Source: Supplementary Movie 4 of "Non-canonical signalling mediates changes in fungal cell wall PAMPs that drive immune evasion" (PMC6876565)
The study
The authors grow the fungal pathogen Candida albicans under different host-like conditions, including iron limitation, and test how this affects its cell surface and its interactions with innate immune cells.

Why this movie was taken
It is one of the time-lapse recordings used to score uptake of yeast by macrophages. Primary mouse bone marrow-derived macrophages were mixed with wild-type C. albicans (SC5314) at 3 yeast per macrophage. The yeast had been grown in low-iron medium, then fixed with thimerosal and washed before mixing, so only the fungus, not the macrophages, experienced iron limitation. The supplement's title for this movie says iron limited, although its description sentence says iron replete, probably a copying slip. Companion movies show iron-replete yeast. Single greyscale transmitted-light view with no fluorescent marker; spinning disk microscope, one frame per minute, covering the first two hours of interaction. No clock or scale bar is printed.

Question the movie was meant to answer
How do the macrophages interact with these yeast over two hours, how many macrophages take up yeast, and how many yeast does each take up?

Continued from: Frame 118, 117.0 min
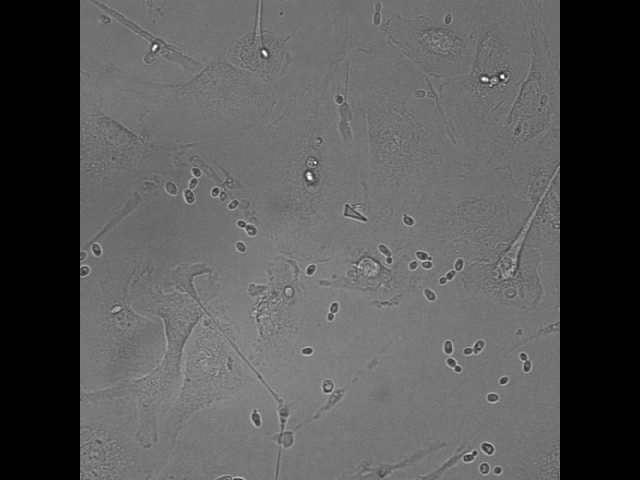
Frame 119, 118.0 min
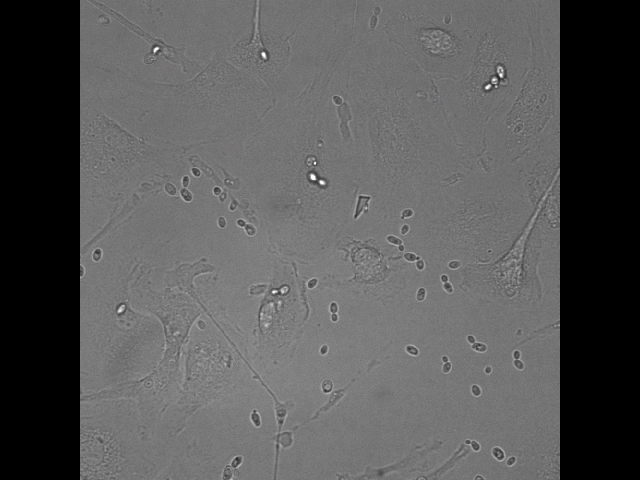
The macrophages end the second hour gripping a minority of yeast, each with roughly one to four cells, while many yeast stay free. Loose yeast between the right-hand cells regroup, as they do each minute. In the macrophage beside the upper-right cell, the two dark, weakly fringed yeast keep their places among the granules, as internal cargo should.

The dark-edged macrophage right of the slender process spreads a thin sheet beyond its budded pair, which turns lengthwise and now lies within the cell's overall outline. Its centre becomes lens-shaped, probably by contraction, though focus adds relief. Both yeast are bright, so they probably still sit on the surface, and I see no closed cup.

The upper-right cell's row swings to a steeper angle yet stays over its body, and the yeast on the flat central macrophage reorient there, fitting cargo that is tethered but mobile. The macrophage near the centre of the field broadens from a compact, refractile centre into a larger granular body as its ruffles fade, without gaining any visible yeast.

Correction: the crystal still lies near the flat central macrophage, so its drift tested attachment less well than I claimed.

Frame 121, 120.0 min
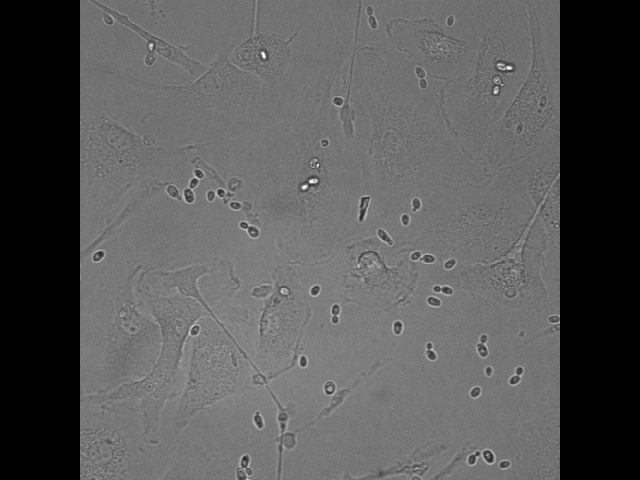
The macrophages reach two hours still remodelling and holding their few yeast, with no clear new uptake. The macrophage near the centre of the field compacts its granular body while thin, ruffled sheets spread mainly on its lower side, probably by actin-driven protrusion. Free yeast near its upper edge stay outside, so this activity has not become feeding. The two dark yeast in the macrophage beside the upper-right cell remain inside its outline.

The dark-edged macrophage keeps its budded pair at its upper end. The pair swings lengthwise by 119 min, then the nearer yeast stays bright while its partner darkens, partly because focus changed. Below, this cell extends a thin strand to the slender process. The pair on the flat central macrophage pivots without leaving, and the upper-right row splits again into two groups, fitting mobile tethers. The bright yeast beside the nucleus of the thin left-hand cell, drawn there by 55 min, loses its brightness at 120 min. It did the same for a single minute at 86 min and returned, so focus is the likeliest cause.

Correction: the dark-edged macrophage's lens-shaped centre has flattened, so the contraction I inferred was transient or a focus effect.

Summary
Bone marrow-derived macrophages catch yeast by chance contact, probably hold them through receptors for wall sugars, and can carry or draw them in before any engulfment. The yeast are dead, so active handling comes from the macrophages, while free yeast merely drift. By 10–17 min a few yeast stay with particular cells. One macrophage slides along its own process carrying a yeast that had been held there since at least 17 min (38–42 min), and another draws a yeast about five lengths inward along an extension (47–55 min). The granular macrophage holds a budded pair at its tail from about 38 min, ruffles around it at 60–62 min and has it within its body by 69–79 min; the pair is lost from view after about 96 min. The triangular macrophage draws in a yeast it had long held at its tip (57–77 min) and keeps it as a small, dim body to the end. The macrophage beside the upper-right cell goes from contact to two apparently internal yeast in about four minutes (104–108 min). Elsewhere bright yeast pivot on cells without enclosure. Many yeast remain free. Frame-to-frame change gives no clear sign of skipped time at these events, but repeated focus shifts change how cells and yeast look.

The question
The movie answers this partly. Contact, retention and inward movement are clear; closure is not resolved. A minority of macrophages hold yeast, about one to five each. The best uptake candidates are four cells: the one beside the upper-right cell (two yeast), the triangular one (one), the granular one (one budded yeast) and the granular lower-left corner cell (one or two, dark since about 37 min). In these the yeast lie within the cell, and in the first three they have about half the bright fringe of free yeast, or not much more. Yeast on the upper-right, flat central, dark-edged, thin left-hand and upper-edge cells stay bright and are better counted as attached. These are estimates from one transmitted-light view. Both appearances also occur in an iron-replete companion movie, so any effect of iron needs counts across all movies.

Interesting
First, yeast on thin processes can move both ways. The same budded yeast goes toward one cell body (47–57 min), climbs back six or seven lengths (61–67 min) and returns about four (89–99 min). Rearward actin flow, which carries virus along HeLa filopodia (PMC2518865), explains one direction only; two cells sharing a process, or passive sliding, might explain the rest. I am fairly sure of the movement and unsure of the cause. Labelled actin with inhibitors would test it.

Second, attachment can greatly outlast the engulfment time known for this fungus, about four to seven minutes in a macrophage line (PMC3305454). The granular and triangular cells held yeast at a tail or tip for over 20 and about 40 min before drawing them in, and the upper-right cell kept bright yeast for two hours, yet another cell took about four minutes. Engulfment may depend on where the yeast is bound or on the cell's ruffling state. I am fairly sure of the delays; z-stacks with a stain reaching only external yeast would decide.

Third, ruffling and contraction often occur without visible capture (89 and 110–120 min), but accompany it in the two cells at 60–62 and 106–107 min. Ruffling may be necessary yet not sufficient, or part of macropinocytosis. Confidence is low to moderate; fluorescent dextran uptake, with and without yeast, would test it.

